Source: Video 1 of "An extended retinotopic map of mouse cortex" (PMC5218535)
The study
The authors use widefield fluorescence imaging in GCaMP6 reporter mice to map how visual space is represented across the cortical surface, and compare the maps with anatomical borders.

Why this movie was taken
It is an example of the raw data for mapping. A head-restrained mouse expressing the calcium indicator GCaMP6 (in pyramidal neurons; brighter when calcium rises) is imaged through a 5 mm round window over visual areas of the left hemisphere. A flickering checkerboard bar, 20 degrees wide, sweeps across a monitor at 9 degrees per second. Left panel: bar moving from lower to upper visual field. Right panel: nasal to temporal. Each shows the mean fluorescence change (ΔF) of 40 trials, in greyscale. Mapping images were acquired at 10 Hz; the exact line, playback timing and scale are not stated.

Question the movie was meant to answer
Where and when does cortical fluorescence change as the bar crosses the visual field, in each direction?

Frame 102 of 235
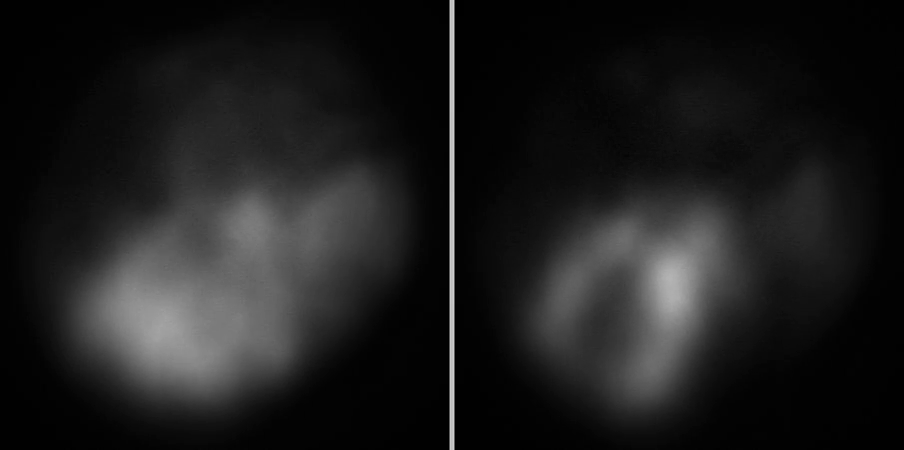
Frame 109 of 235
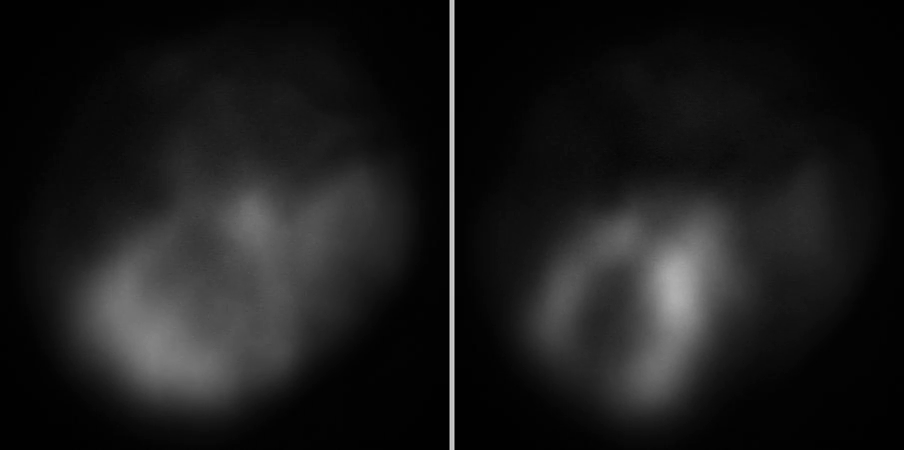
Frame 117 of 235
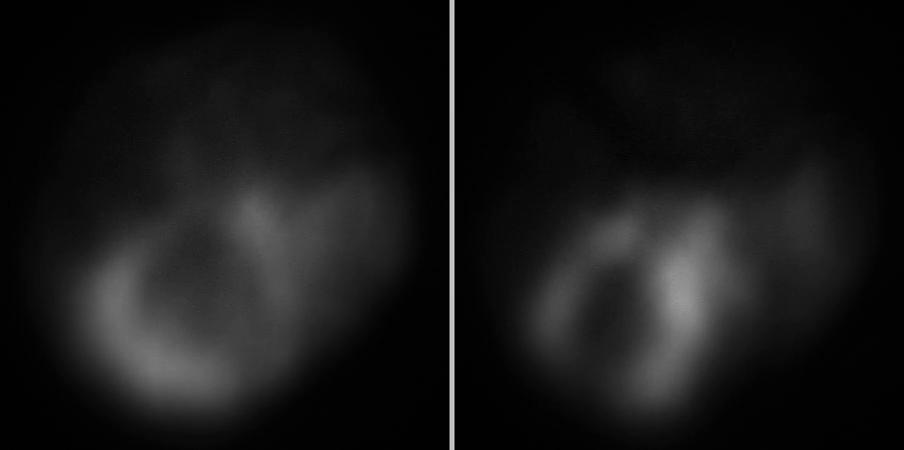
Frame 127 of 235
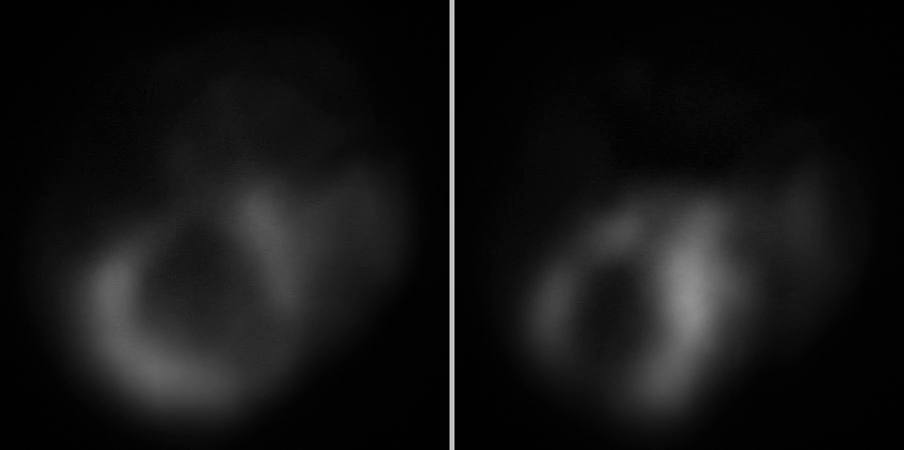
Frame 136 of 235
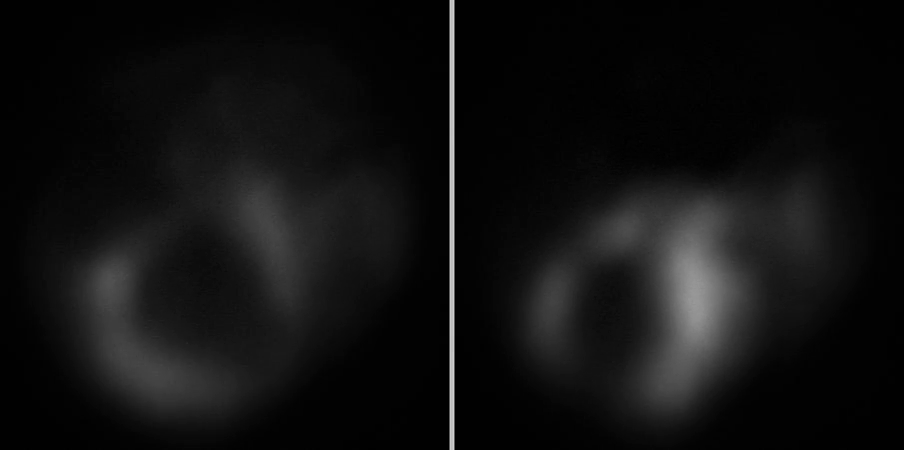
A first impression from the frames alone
A dark hollow forms over early-driven cortex in both sweeps, then faint signal returns at the same place as the pre-stimulus patch. Seen: in both sweeps the early-driven cortex turns into a hollow (clear by frames 121-148) and later glows faintly (vertical about 170-205, horizontal about 214-235). In the vertical sweep the returning patch (187-205) matches the pre-stimulus patch (14-21). It is visibly displaced from the first onset focus (27-34) and lies nearer the later, strongest response (about 67-81). So the late signal may follow how strongly cortex was driven, not which cells fired first. Established: haemoglobin absorbs fluorescence, and active cortex receives more blood after a delay. Inference: recovery from blood absorption, rebound after prolonged adaptation or inhibition, or a between-trial state carried into the next sweep. The vertical return starts before the estimated bar offset (about 175), which argues against a simple offset response. The pre-stimulus patch fades towards bar onset, which argues against ramping anticipation.

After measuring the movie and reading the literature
Glowing patches are baseline offsets over a post-response dip
After the bar has passed, the early-driven visual cortex dips below its resting fluorescence and only partly recovers; it looks like a returning glow matching a patch before the stimulus because each pixel in the movie appears to be displayed relative to its own darkest moment.

Two tests that would settle this could not be run: the original delta-F data were not available to prove the display step, and no calcium-independent channel exists to identify the cause of the dip.

What is seen: in 2 of 2 panels, cortex driven early by the bar darkens after the bar moves on, then glows faintly near where a patch was visible before the stimulus. In the vertical sweep the two patches lie within two pixels of each other and about 30 from the first onset focus; in the horizontal sweep they are about seven apart.

The appearance is misleading. The authors subtract the mean of the two seconds before the stimulus, so those frames should average near zero. They do not. All 61,876 and 51,067 responding pixels in the two panels fall to 3 grey levels or less, at different times in different places. They stay near that floor for a median of 5 and 7 frames; clipping negative values would give 72 and 60. The simplest inference is that each pixel's minimum was subtracted for display. A pixel that later dips deeply then looks bright beforehand by the depth of its dip. The first patch is the later hollow with its sign flipped; the second is the same offset, partly restored.

With frames 1-20 returned to zero, late signal exceeds baseline in none of the vertical pixels and 1,245 of the horizontal ones, the latter in late-driven cortex. Of 106,564 pixels that dipped, 423 regain baseline and none by more than 3 levels. Against this, using only frames 18-21 as baseline puts 25.4% of horizontal pixels above it, though both patches stay below. So recovery is seen; rebound is not.

What remains is an undershoot, which the paper already plots in three V1 traces of Fig 2D and in awake traces of Fig 2-supplement 5. Its cause is untested. The authors suggest vasodilation after flashes, and wild-type fluorescence falls 2.3%. Other work describes haemodynamic absorption and a fall in calcium-independent GFP during gratings. Broad decline contributes: the first-to-last step is nearly as large around the patches as in them. Neural depression remains possible; one GCaMP6s study kept some after haemodynamic correction for microstimulation.

The proposed rule, that late signal follows drive strength and not timing, fails to generalise: recovery tracks amplitude best in the vertical sweep but timing in the horizontal. A state carried between sweeps is not excluded, but is not needed; my closed-cycle check just before onset was circular and is withdrawn.

The first reader was right about the coincidence and about recovery from blood absorption as plausible. The score is low: an inferred display offset over an ordinary dip already in the paper.

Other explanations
Genuine rebound or reactivation above baseline (~4%): 0 of 106,564 dipped pixels regain baseline by more than 3 levels; 423 reach it marginally. Recovery from the dip is real; a rebound is not seen.
Trace carried into the next sweep (~8%): not excluded. Sweep order is not stated in the passages read; Fig 2C shows consecutive same-direction sweeps, making frames 1-20 a continuation of the previous gap. My closed-cycle plot set frames 15-20 to zero, so its lack of a local excess THERE is by construction and is no evidence. At other gap times (closed-cycle last 5 frames and frames 1-10) the core is not above other regions in the vertical sweep (0.7 and 4.6 against 2.3-6.9 and 3.1-7.1).
Neural suppression or adaptation as main cause of the dip (~20%): not separable here; PMC11002944 retained a significant depression after haemodynamic correction following 10 Hz microstimulation.
Bleaching or whole-field drift alone (~12%): explains a broad step but not a core minimum at 151 followed by recovery.
Clipping of negative values (~3%): fails the simulated control.
Anticipation: the fall before onset is not confined to the patch.
Late signal follows drive strength, not timing: not supported as a general rule. Core recovery versus peak amplitude/time: rho 0.86/-0.66 vertical but 0.38/-0.91 horizontal. The horizontal test is confounded by cortex still decaying.

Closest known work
Nearest: PMC5218535 (source, opened): plots the dip and partial recovery for this stimulus (Fig 2D) and suggests vasodilation for brief flashes; does not map the dip or mention the display baseline. What is left as new: only that the patches in Video 1 can be read as a baseline offset, a caution about the display and not biology.
PMC5003860 (opened, passages): functional hyperaemia modulates widefield fluorescence and needs correction; same proposed mechanism, different stimulus.
PMC12119086 (opened, passages): GFP signal in V1 falls with full-field gratings; same sign without calcium, two-photon traces.
PMC11002944 (opened, passages): Thy1-GCaMP6s widefield; visual responses show activation and depression, and haemodynamic responses outlast activation; no travelling bar.
PMC4922613 (opened, passages): drifting-bar haemodynamics in awake mice, split into local retinotopic and larger global parts; no calcium signal.
PMC7647397 (opened, passages): discusses vessel effects on widefield fluorescence.
Pisauro 2013 and Valley 2020 are cited in these papers; not returned by searches, not opened.

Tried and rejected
Clipping at zero, saturation as cause, splicing as cause of the black left panel: rejected. Rise above baseline: rejected for the patches under three baselines. Amplitude-only rule: the two sweeps disagree. Closed-cycle test before onset: withdrawn as circular. Offset response: in the vertical core recovery starts at the minimum (151), before sync-marked bar off (~175).
Measurements against or complicating my reading: late signal above baseline in up to 25.4% of horizontal pixels when frames 18-21 are the baseline; 423 vertical pixels marginally regain baseline; 10% of horizontal and 1.7% of vertical responding pixels have their minimum before frame 24, so not all cortex dips below its pre-onset level; horizontal pre/late correlation is only 0.63; the first-to-last step is only slightly larger at the patch than around it (15.2 v 13.3; 12.1 v 10.6), so a large part of the apparent loss is broad. Linear closure is an assumption. Display gamma is unknown, so grey levels are not percentages.

